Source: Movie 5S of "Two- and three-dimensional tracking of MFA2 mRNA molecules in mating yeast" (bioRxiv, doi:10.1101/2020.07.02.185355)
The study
The authors film fluorescently tagged mRNA granules in living budding yeast (Saccharomyces cerevisiae) treated with the mating pheromone α-factor, which makes cells grow a projection called a shmoo. They track single granules in 2D and 3D to describe their paths and speeds. MFA2 encodes the mating pheromone a-factor.

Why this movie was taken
It is part of the high time resolution 2D tracking of granules in wild-type cells (strain ySA056), after 2 h in 3 nM α-factor. The MFA2 transcript carries 16 U1A-binding sites in its 3'UTR and is bound by U1A-GFP, so bright spots, shown here in grey, report MFA2 mRNA granules. Single panel, widefield fluorescence, no z-stack, one image about every 0.055 s for about 1 min; the authors' playback is sped up. The cell of interest is the one in the middle of the field. Coloured marks are tracking overlays added by software; their colour follows the time bar at bottom right. Elapsed time is at bottom left. Scale bar 2 µm.

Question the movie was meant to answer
How do individual MFA2 mRNA granules move within a pheromone-treated cell over about a minute, when sampled at short intervals?

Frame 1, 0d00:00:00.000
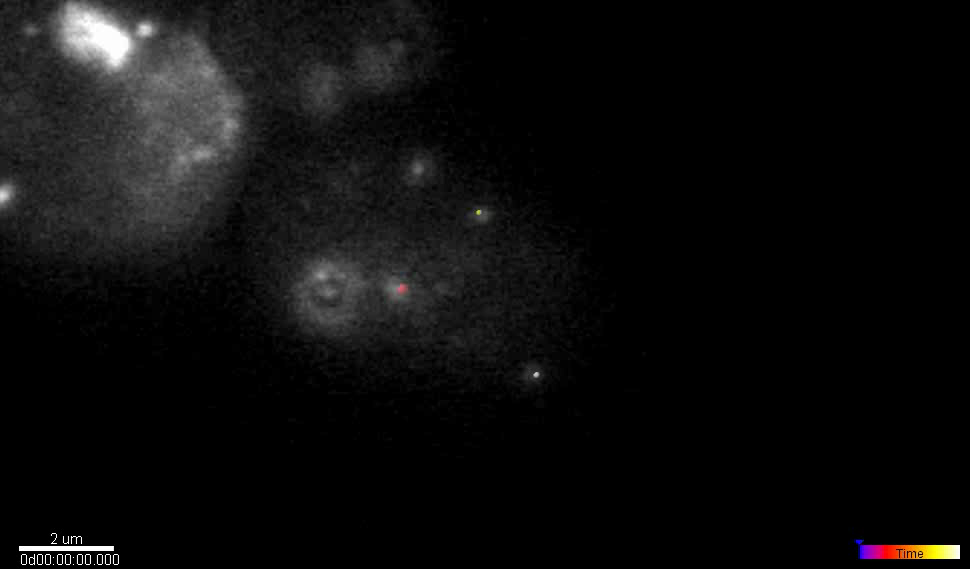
This is a budding yeast cell responding to mating pheromone. In other work, α-factor binds the receptor Ste2 on a MATa cell, and a MAP kinase cascade arrests the cycle in G1, switches on mating genes including MFA2, and polarizes actin and secretion toward a growing shmoo. MFA2 mRNA encodes the a-factor precursor. Tagged MFA2 has been reported in P-body-related granules at the shmoo tip, perhaps so that a-factor is made near where it is released; but when expressed from its own gene it was found on the ER of the cell body, with P-body association only on overexpression (PMC8137142). Its destination is therefore disputed. Here U1A-GFP marks the tagged transcript. Sampling every 0.055 s should show whether a granule jiggles in place, diffuses in a confined space or makes directed runs, as expected if a motor pulls it along actin.

After 2 h in pheromone, the middle cell already holds its MFA2 mRNA in several discrete granules, roughly 1.5 to 3 µm from their nearest neighbours, over faint cytoplasmic signal that is probably unassembled reporter. The concentric ring is probably a bright granule out of focus rather than an organelle, so granules occupy different depths. The dim outline is pear-shaped and narrows toward the far edge, which may be a broad projection but is not a clear shmoo. Two other cells adjoin it: a neighbour with about twice the diffuse signal and a large bright mass, and a dim third cell. Reporter or mRNA levels therefore probably vary between cells. Motion cannot yet be judged.

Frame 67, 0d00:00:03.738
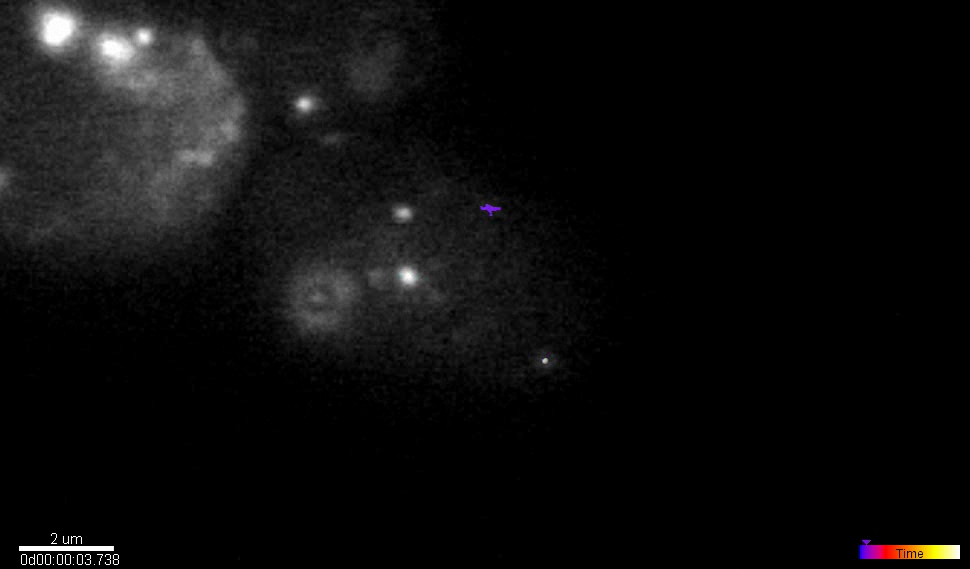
The MFA2 granules move independently on a scale of seconds, in and out of focus as well as sideways. In the middle cell, one granule lingers within about 0.5 µm for about 1.3 s, then travels nearly 1 µm toward the brightest central granule in under 2 s before slowing. Such a burst could be a motor-driven run or, in a small fluid cytoplasm, a chance diffusive displacement; one step cannot decide. The central granule shifts only about 0.3 µm and sharpens, while the granule with the displayed short track stayed within roughly 0.4 µm before its signal faded, probably by leaving the focal plane. The spot at the far edge of the cell shifts about 0.5 µm, fades at about 1.8 s and returns by 3.6 s within about 0.3 µm of where it was lost, so fading need not mean disassembly.

Another granule moves out from the ring, which persists, supporting a separate defocused granule there. In the neighbouring cell, the bright mass resolves into two separate bodies, so it was probably overlapping or clustered granules, although splitting is possible.

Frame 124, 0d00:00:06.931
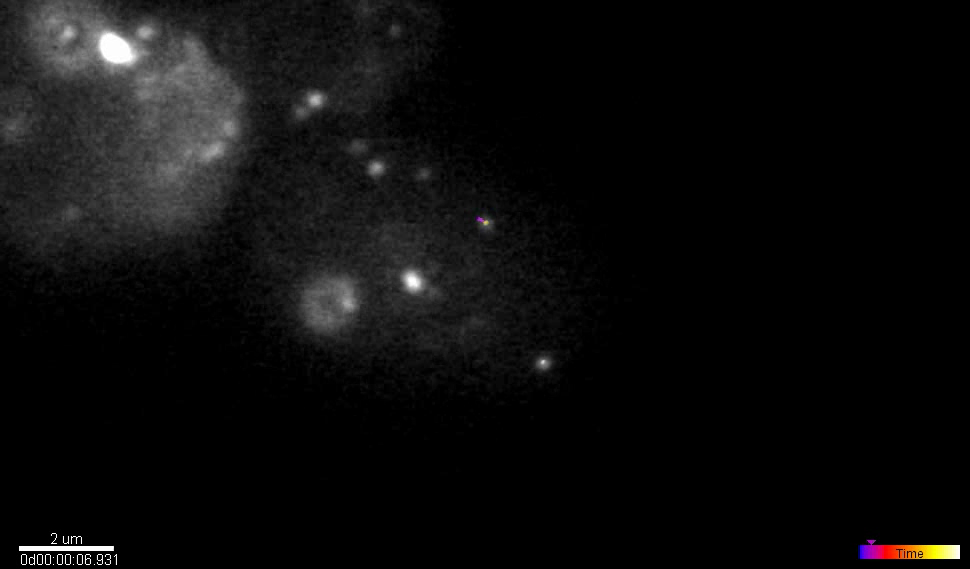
The granules in the middle cell now show clearly different mobilities, which suggests that local attachment or crowding matters as well as granule size. The spot at the far edge stays within about 0.2 µm for over 3 s, and the central granule also shifts by roughly 0.2 µm. The granule that probably made the earlier run toward the centre moves about 1.1 µm away again, in uneven steps with pauses. This reversal weakens the case for a sustained one-way motor run, but does not exclude short pulls.

The tracked granule reappears within about 0.3 µm of where it faded, so it left focus rather than dissolving. In the dim third cell, which touches the middle cell, one spot resolves into two that stay about 0.4 µm apart for most of this stretch while their orientation changes, perhaps tethered or sharing a confined space. In the neighbouring cell, a bright body blurs into a ring, supporting the defocus reading; the middle cell's ring shrinks, so its granule is probably approaching focus.

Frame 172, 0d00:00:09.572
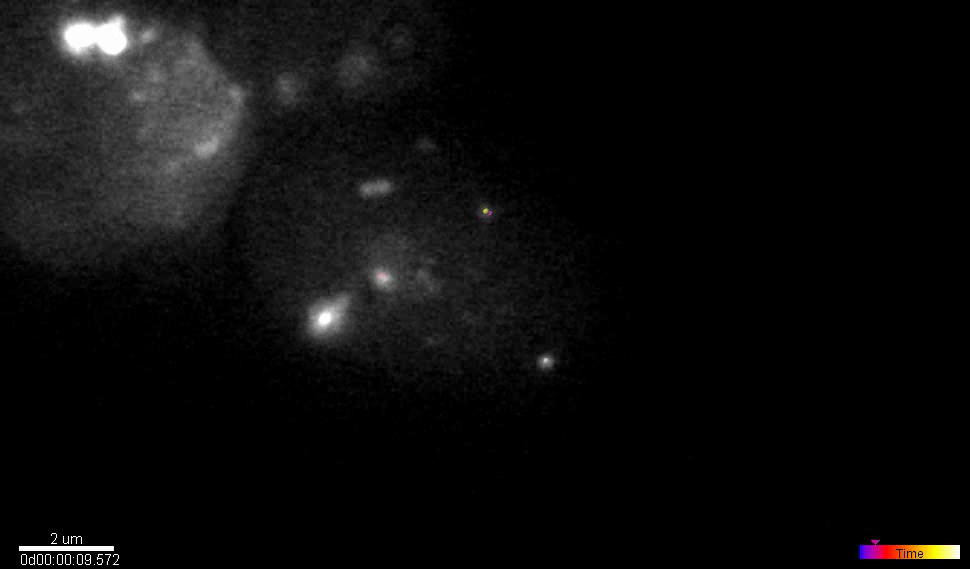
The ring resolves into one compact granule, now the brightest in the middle cell, confirming that it was a defocused MFA2 granule rather than an organelle. The ring persists until about 8.7 s, then collapses within a second while its centre shifts only about 0.3 µm sideways, so much of this motion was probably along the depth axis, which 2D tracking misses. The smaller spot seen over the ring remains beside it, as an overlapping or associated granule.

The former brightest granule drifts about 0.6 µm toward it, mostly after 8.2 s, while dimming, probably as it leaves focus. The edge granule barely moves and stays sharp, arguing against a whole-field focus shift and favouring tethering or tight confinement there. The tracked granule moves only about 0.2 µm. On the side facing the third cell, two granules close to about 0.4 µm without visible fusion, and a dimmer one moves about 0.7 µm between 8.2 and 9.5 s to the cell margin, where it slows. These varied paths fit diffusion or short pulls, not coordinated flow. In the neighbour, the ring-like body also sharpens, close to the other.

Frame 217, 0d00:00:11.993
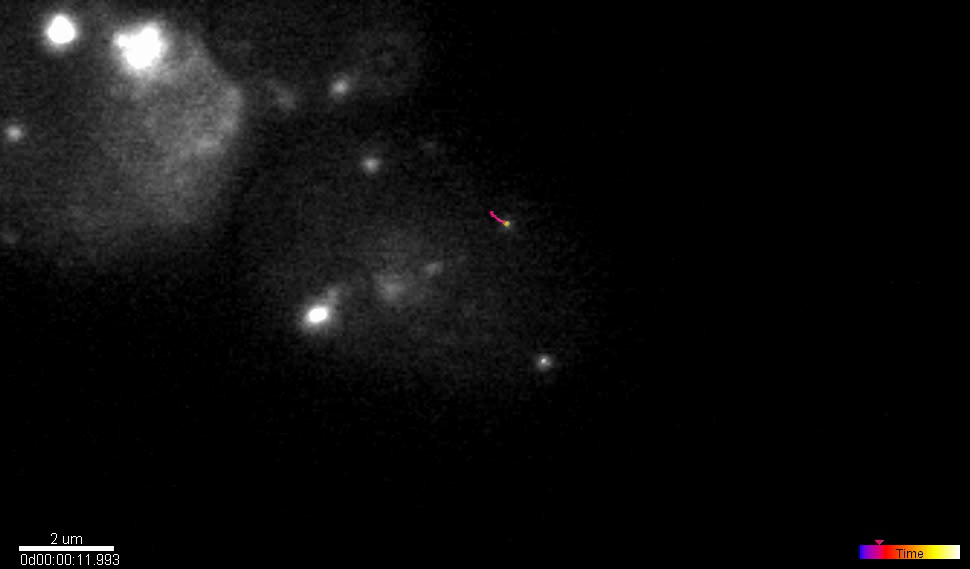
The MFA2 granules switch between dwelling and moving on a timescale of about a second. The tracked granule wanders within roughly 0.3 µm until about 11.1 s, then travels about 0.5 µm in 0.9 s along a fairly straight path. A short actin-based pull could do this, but so could diffusion, and a dwell followed by a run this brief cannot separate them.

In the middle cell, the pair on the side facing the third cell rotates, then looks like one compact spot, elongates again and ends compact. Its granules therefore probably stay linked or co-confined and overlap in projection, rather than having fused. The dim granule at the nearby margin stays put. The former brightest granule blurs away, most likely in depth, while the present brightest keeps its dim companion and shifts only 0.2 µm. The edge granule still stays put, strengthening the case for local anchoring.

In the neighbour, the two bright bodies separate from about 0.7 to 1.7 µm, so their closeness was not stable docking; one now looks lumpy, perhaps several overlapping granules.

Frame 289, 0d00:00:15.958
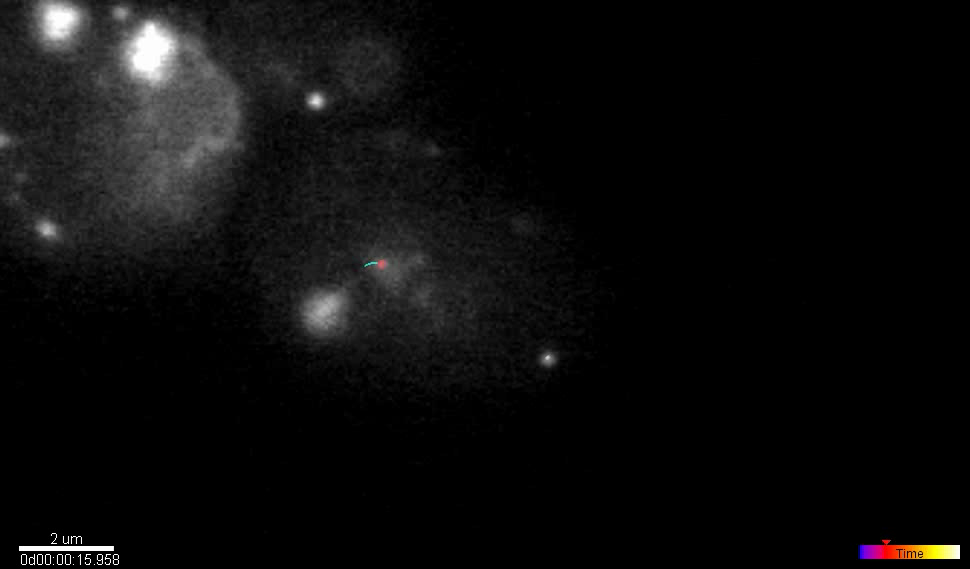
The MFA2 granules keep swapping between dwelling and moving, with much of the motion in depth. The brightest granule in the middle cell spreads from a compact spot into a broad, dimmer patch between 12.7 and 13.3 s, while shifting only about 0.15 µm sideways. It therefore most likely left focus rather than coming apart. Its companion ends up about 0.8 µm away and fades by 15.3 s, so any link between the two was loose or only apparent.

The granule that made the short run doubles back about 0.2 µm by 12.7 s and then blurs, favouring diffusion or brief pulls over sustained transport; a faint patch that is probably the same granule then drifts about 0.4 µm outward. The central granule, probably the former brightest and now dim and less precisely located, dwells until about 14.6 s, then moves about 0.5 µm in 1.3 s. The edge granule still shifts only about 0.1 µm, consistent with anchoring.

In the neighbour, a small granule moves clear of the lumpy body, supporting overlapping granules there, though budding off is possible.

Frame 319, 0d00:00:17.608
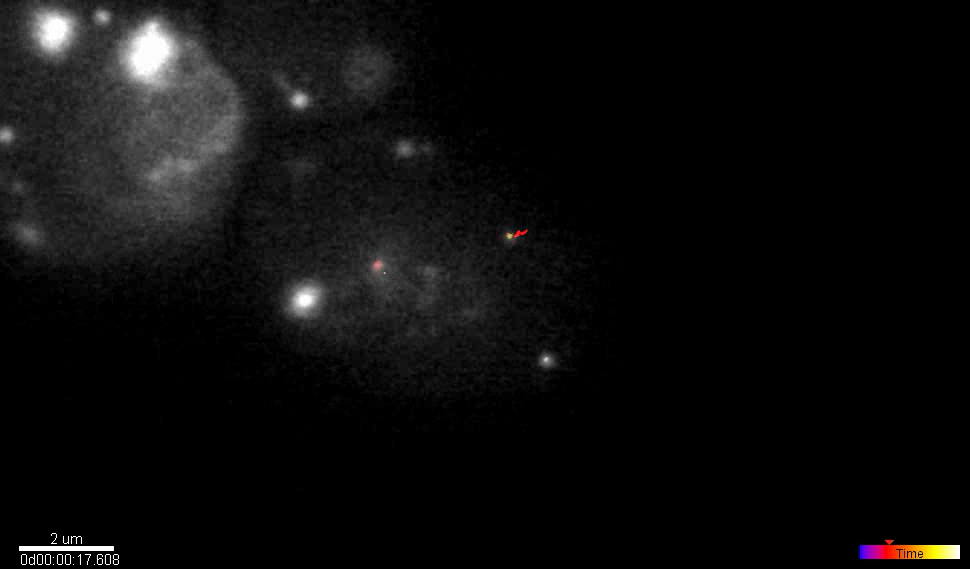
The brightest granule in the middle cell is intact, and its focus fluctuates in under a second. Its broad patch condenses into a compact spot by 16.5 s, broadens again around 17.1 to 17.3 s, then sharpens, while drifting about 0.4 µm sideways overall. This supports the earlier reading that it had left focus rather than come apart, and suggests back-and-forth motion in depth, more like confined diffusion than sustained transport.

The tracked central granule also doubles back, moving out roughly 0.4 µm and returning almost to its start, which weakens the case that its earlier move began a directed run. Near the far edge, the granule that made the short run probably returns to focus: its faint blur sharpens by 16.8 s, then moves about 0.35 µm inward in 0.8 s. The edge granule stays put, so mobility there differs between individual granules.

In the third cell, a granule shifts about 0.35 µm and then stalls beside a faint streak, which could be another granule or a tether. In the middle cell, a granule brightens beside the dim one held at the margin, probably also coming into focus.

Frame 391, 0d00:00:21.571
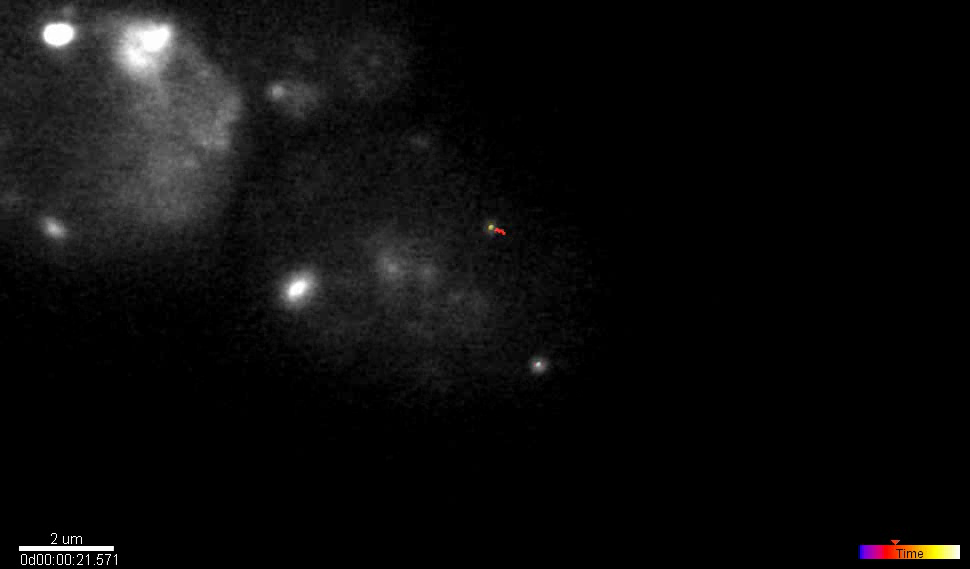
The MFA2 granules mostly dwell within small zones, broken by short moves and changes of depth. The granule near the far edge that had moved inward stalls within about 0.2 µm until roughly 20.3 s, then moves on about 0.35 µm in the same direction. Two inward steps with a pause could be intermittent actin-based pulls, though diffusion could also produce them. The anchored edge granule itself shifts nearly 0.2 µm, late on, so its hold is loose. The brightest granule stays compact and wanders within about 0.4 µm, as expected for confinement.

In the third cell, the stalled granule loses its streak, brightens, then resolves by 20.9 s into two dimmer spots about 0.4 µm apart, one of which blurs. Two granules probably overlapped, making a second granule likelier than a tether, but splitting is possible. The central granule of the middle cell is sharp enough at first to be followed about 0.6 µm between 18 and 19 s, then blurs so much that its track says little. In the neighbour, a granule fades into a broad blur, and one sharpens about 0.5 µm away, probably the same one returning to focus.

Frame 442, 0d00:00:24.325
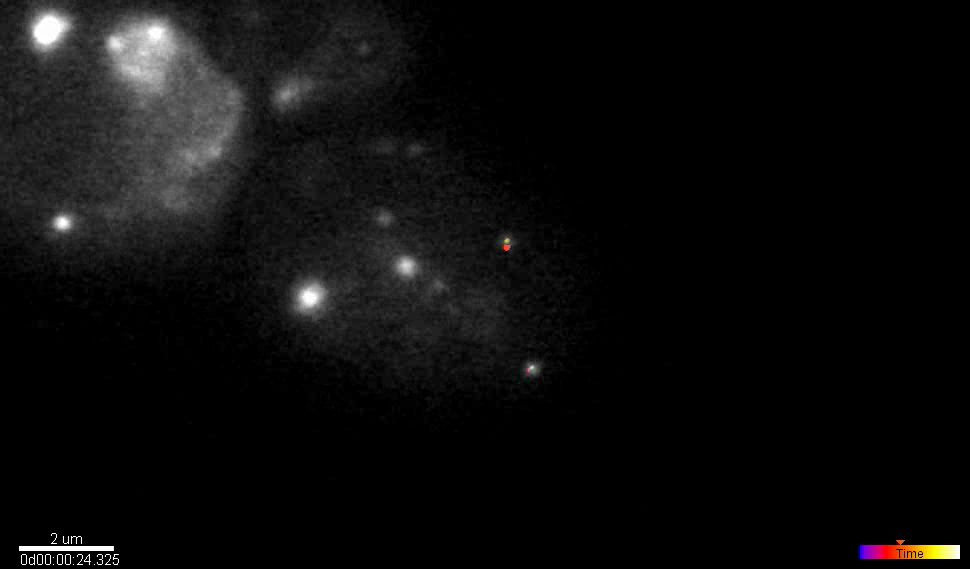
The MFA2 granules reverse direction readily, so the tracked one now looks less like cargo on a sustained run. Rather than continuing inward, this granule near the far edge moves sideways, then curves back outward by about 23.4 s, ending near where its last inward step began. This weakens my suggestion of two same-direction pulls and favours confined diffusion, although motors could still contribute.

In the middle of the cell, the blurred signal resolves into separate granules. One holds position until about 23 s, then shifts 0.3 µm as it sharpens, probably entering focus. A dimmer one leaves its side around 22.6 s and ends about 1.1 µm away, backtracking on the way. The brightest granule drifts about 0.3 µm, the edge granule under 0.2 µm. The dim granule at the margin facing the third cell has kept its place since it arrived there, so the edge granule is not the only one held.

In the third cell, the pair merges into one spot, blurs and reappears double, supporting overlap over splitting. The neighbour's lumpy body now shows distinct spots, supporting clustered granules.

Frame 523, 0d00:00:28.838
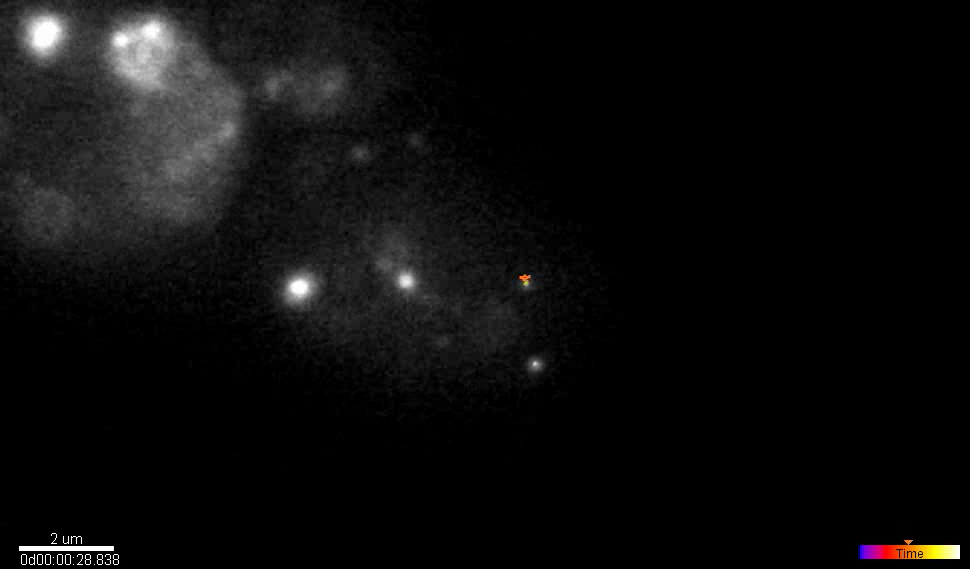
The tracked MFA2 granule alternates between back-and-forth motion and a longer one-way drift. It jumps outward about 0.45 µm in under 0.8 s, pauses, doubles back about 0.3 µm, then from 26.6 s moves roughly 0.7 µm toward the edge granule in about 2 s, slowing as it goes. That last stretch could be an actin-based pull, but the reversal before it and its low speed also fit diffusion. The edge granule stays within about 0.2 µm.

The brightest granule blurs into a ring by 25.9 s and is compact again by 27.4 s, so it survived intact. The central granule blurs and sharpens alongside it, as does one in a third cell, while a dimmer central granule blurs as they sharpen. This shared timing suggests some depth changes I attributed to individual granules may reflect a small focus shift, although the edge granule stays sharp.

In the neighbour, a row of small spots lines the side facing the middle cell, possibly granules held near the cortex or pushed there by a vacuole.

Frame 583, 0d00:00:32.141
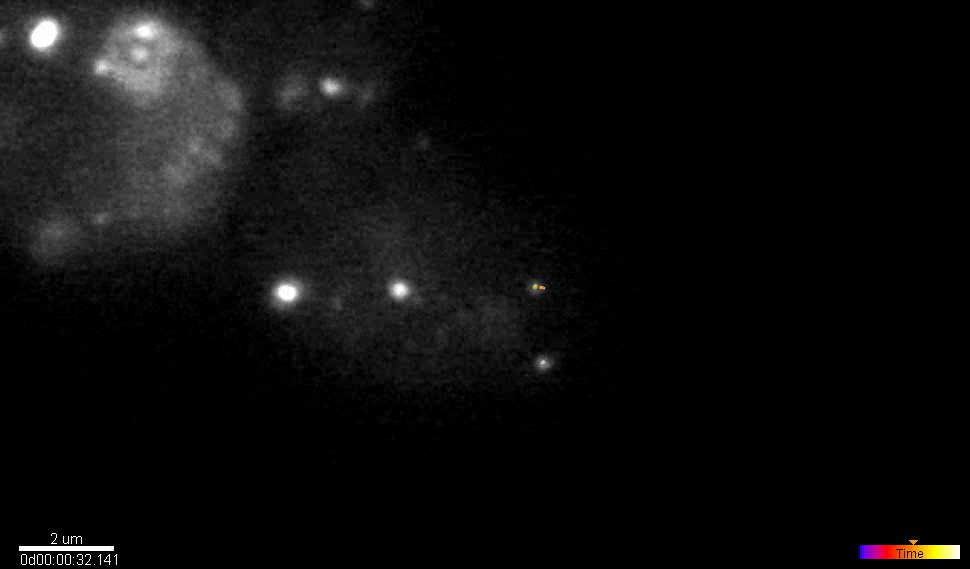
The MFA2 granules again mostly dwell, and the tracked one shows no sign of resuming a run. It drifts about 0.25 µm outward until 29.9 s, then stays within about 0.1 µm, while the edge granule shifts under 0.2 µm, so both seem loosely held in the same outer region.

The brightest granule blurs within 0.55 s, stays broad until about 31 s, then condenses again, moving only about 0.3 µm sideways. The central granule brightens just as it blurs and dims only later. This mismatch weakens my suggestion of a shared focus shift and favours independent motion in depth.

In the third cell, spots come and go along a line, ending as one sharp granule flanked by two dimmer ones about 0.8 µm apart. The supposed pair there is therefore probably at least three granules sharing a narrow zone.

In the neighbour, a spot brightens at the lumpy body's margin and moves outward about 0.4 µm, supporting a loose cluster. Its row of small spots persists, consistent with confinement near the cortex.

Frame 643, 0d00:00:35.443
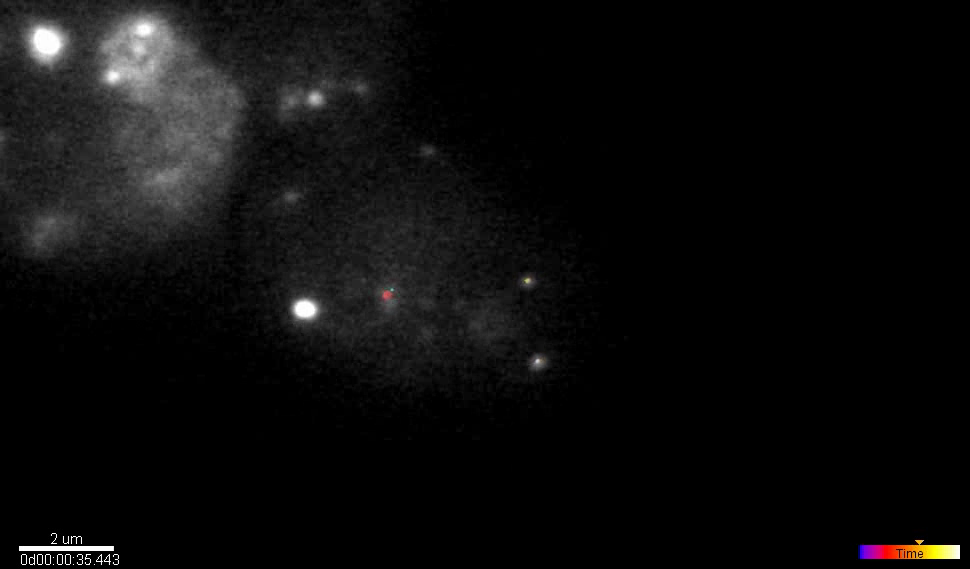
The MFA2 granules in the middle cell keep dwelling and making short hops, without coordinated flow. The brightest granule stays compact, wandering about 0.25 µm until 34.9 s and then shifting nearly 0.4 µm in 0.55 s. A brief pull or ordinary diffusion could do this. A dim granule moves about 0.4 µm toward it between 34.3 and 34.9 s, then is lost to view, faded or hidden in its glare, so fusion cannot be inferred. The central granule dims gradually from about 32.7 s, with little sideways motion until the end, probably drifting out of focus. Both edge granules stay within about 0.25 µm, consistent with loose holding. A granule on the side facing the neighbour enters focus by 35.4 s.

In the third cell, the three granules remain in their narrow zone, and two pivot around each other about 0.6 µm apart, supporting co-confinement or a loose tether.

In the neighbour, the row of small spots blurs away into diffuse signal, so my reading of stable confinement near the cortex looks weaker.

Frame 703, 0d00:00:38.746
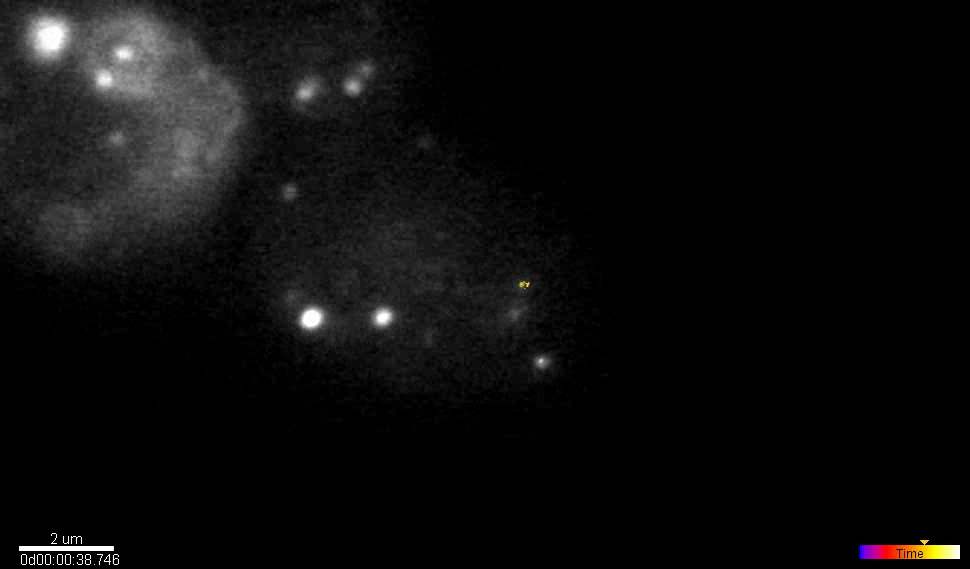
The MFA2 granules keep exploring the cytoplasm in all three dimensions. The central granule moves about 0.7 µm toward the brightest one by 36.5 s, then turns back and sharpens into a bright, compact spot by 38.7 s. Its return supports the reading that it had left focus, not dissolved, and the reversal again argues against sustained transport. The two granules come within about 1.1 µm but do not merge. The brightest jumps nearly 0.5 µm around 36.5 to 37.1 s, then drifts partly back.

In the third cell, one granule leaves its partner after 36.5 s and moves about 0.7 µm in 2.2 s to the third, so the suggested tether was at most temporary. This steady drift of about 0.3 µm/s lies within speeds reported for motor-driven ASH1 mRNA in yeast, but diffusion remains possible.

Both edge granules of the middle cell shift only about 0.1 µm, although one fades. A blur beside them condenses and moves roughly 0.5 µm outward, so only some granules there are held.

